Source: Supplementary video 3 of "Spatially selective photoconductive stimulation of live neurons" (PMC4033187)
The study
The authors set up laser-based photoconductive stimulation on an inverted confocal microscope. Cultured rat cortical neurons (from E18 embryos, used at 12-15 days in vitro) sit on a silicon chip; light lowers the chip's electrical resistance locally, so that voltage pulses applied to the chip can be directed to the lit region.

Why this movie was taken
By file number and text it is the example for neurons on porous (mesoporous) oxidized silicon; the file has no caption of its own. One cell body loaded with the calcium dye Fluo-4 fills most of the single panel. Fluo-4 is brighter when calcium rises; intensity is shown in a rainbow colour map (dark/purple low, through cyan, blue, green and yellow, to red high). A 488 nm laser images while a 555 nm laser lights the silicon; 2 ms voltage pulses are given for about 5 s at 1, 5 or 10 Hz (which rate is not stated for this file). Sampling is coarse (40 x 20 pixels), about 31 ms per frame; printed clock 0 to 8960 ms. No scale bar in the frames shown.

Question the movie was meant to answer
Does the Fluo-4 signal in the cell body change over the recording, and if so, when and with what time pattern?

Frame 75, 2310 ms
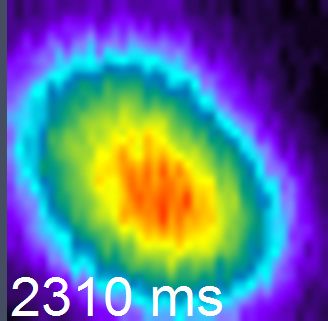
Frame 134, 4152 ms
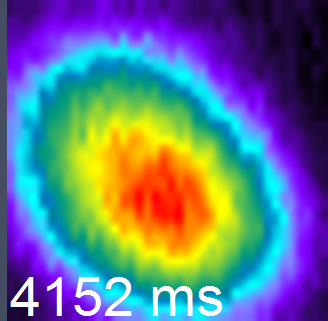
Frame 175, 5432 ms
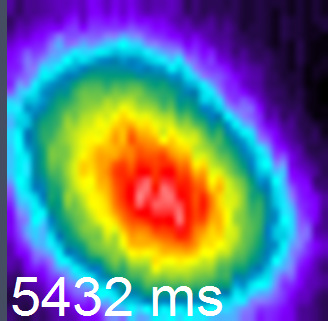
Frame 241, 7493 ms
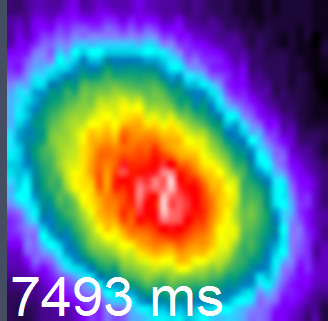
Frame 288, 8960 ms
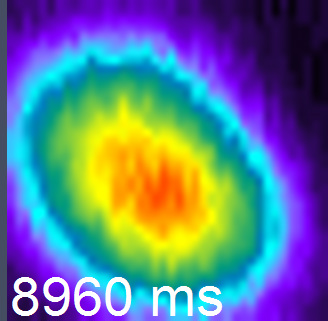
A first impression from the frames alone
The last two calcium bouts change form: a quick step is followed by prolonged filling. Seen: in bouts one to four most of the climb takes about 0.1 s. In the fifth it takes about 0.2 s, with the peak about 0.4 s after onset. In the sixth it takes about 0.35 s and leads into a broad top to about 6.25 s. The unclipped margin shows the same rounded top, so display clipping does not explain it. Known: channel entry during one spike lasts milliseconds, so a 2 ms pulse evoking one spike should not keep Fluo-4 rising this long. Inference: by the fifth pulse the cell may have passed a threshold into after-discharge, a calcium- or NMDA-driven plateau depolarization, recurrent network input, or calcium-induced release from a loaded endoplasmic reticulum. If so, the stimulator is no longer evoking a unit response per pulse.

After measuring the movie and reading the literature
Some pulses make calcium keep climbing afterwards
In this one neuron the first four calcium jumps rise within about a tenth of a second and then decay, but the last two of six stay up or keep climbing for about 0.4 to 0.6 seconds, for a reason the movie cannot show.

What cannot be said comes first: there is no voltage record, pulse log or drug test, so the cause is untested. The measurement concerns one cell, and two of its six bouts.

In that cell the last two calcium rises do differ. In the first four, Fluo-4 climbs in about 0.1 s, peaks about 0.2 s after the trough and falls. The fifth peaks at 0.41-0.47 s and the sixth at 0.56-0.59 s. Clipping is confined mainly to the sixth bout's core. In the unclipped rim, bouts 1-4 keep 66-77% of their early gain at 0.4 s, bouts 5 and 6 keep 110% and 143%. The two are not equally strong. The sixth climbs in every zone. In the fifth, the dimmest rim segment peaks as early as before, at 0.22 s, and is then held up; the later climb is mostly in the core, where diffusion may contribute.

The simplest reading is that excitation outlasted the 2 ms pulse. The idea that a threshold had been passed by the fifth pulse fares badly: 0 of 3 other example cells change late. One of the three, on porous carbonized silicon, climbs slowly after its first two pulses and then gives sharp steps, the reverse order. The polished-silicon and field-stimulated cells never exceed a ratio of 1, although the polished cell is nearly flat in its first two bouts.

Neighbouring neurons are a plausible source. The paper reports that porous chips excite many cells around the target, and late responses to single pulses are known in cultured networks (nearest: PMC4838830; also). Three things speak against it: field stimulation drives neighbours too, with no prolongation in its one example; the averaged porous-carbonized trace has sharp peaks; and the 40-cell average on this substrate has rounded peaks after every pulse without a late switch. Timing irregularity does not help, because two other movies gave larger scatter. An intrinsic plateau, store release, a stimulation fault, slower calcium removal and an unseen focus change remain open.

The paper shows this same cell in Fig. 4L, but only for three pulses, and does not discuss transient shape. What is left as new is a single example of a known kind: fluorescence locked to each pulse need not mean an equal response per pulse. Raw single-cell traces from the 40 cells would show how common it is; glutamate-receptor block with a pulse log would test the cause.

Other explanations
1. Intrinsic plateau or after-discharge (L-type or NMDA): fits, cannot be separated from network input; about 20%. 2. Store release: fits late growth here, but Movie 4 fills slowly before calcium has accumulated, and PMC9795003 found a ryanodine-receptor share with 50 pulses but not 15 pulses at 9 Hz; about 10%. 3. Extra or longer pulses, membrane leak, electrode or laser fault: stimulation was started by hand, no pulse record, voltage set a little below that giving hydrolysis; no obvious sub-steps in the tails, but not excluded; about 15%. 4. Diffusion into the core or nucleus, slower removal, or a focus change, together about 15%. Diffusion is real (core lags even in bout 1) and may supply much of bout 5's late climb, but bouts 1-4 rims fall to 0.55-0.77 while bouts 5-6 rims do not fall. Decay is slower after bout 6 (tau 2.8-4.6 s against 0.9-1.8 s before); slow removal could hold the signal up but not make it climb. Focus is untested. 5. Clipping, colour map or dye saturation: rejected as sole cause, since a monotone transform of one pixel's signal keeps its peak time and the rim is unclipped.

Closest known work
Nearest, opened (passages): PMC4838830, rat cortical cultures give an early direct and a late reverberating response to brief light pulses; same idea that the response outlasts the pulse, but spikes on arrays rather than one soma's calcium. Also opened (passages): PMC4446271, one electrical stimulus evokes 2-5 s reverberation in small networks and up to 300 ms in slices; PMC10170002, single pulses evoke reverberation over 500 ms with a probability below one, as synaptic currents; PMC5567348, single pulses evoke network bursts in rat cortical cultures, some stimuli failing or incomplete; PMC11307552, photoconductive stimulation with Fluo-4 and post-stimulus activity at the stimulus frequency; PMC9795003, delayed nuclear calcium and store contribution with long stimulation. Source PMC4033187 (opened): average traces only. PMC3240185 (abstract only): variable responses to identical stimuli in cortical cultures. What is left as new: one cell whose somatic transient changes from brief to prolonged within a six-pulse photoconductive train; the general phenomenon is known.

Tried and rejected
Clipping as sole cause (rim pixels, peak-time argument, single-segment pixels). Duplicate frames. A general rule that later pulses prolong the response (0 of 3 other cells). A rule for porous chips: 2 of 2 example cells, but in opposite order, and Fig. 4M's mean speaks against it. Absolute dF/F was not used, because the two scales disagree strongly, and the same scales were carried over to the other movies without separate fitting. Onset irregularity dropped as support. Area as a focus test failed, since it follows brightness. A small foot starts about 0.1 s before bout 1's main rise (2.9 SD at 0.53 s, 6.6 SD at 0.59 s), cause unknown. One fit failed on a code error. No call remained for further tests after the request to recheck.

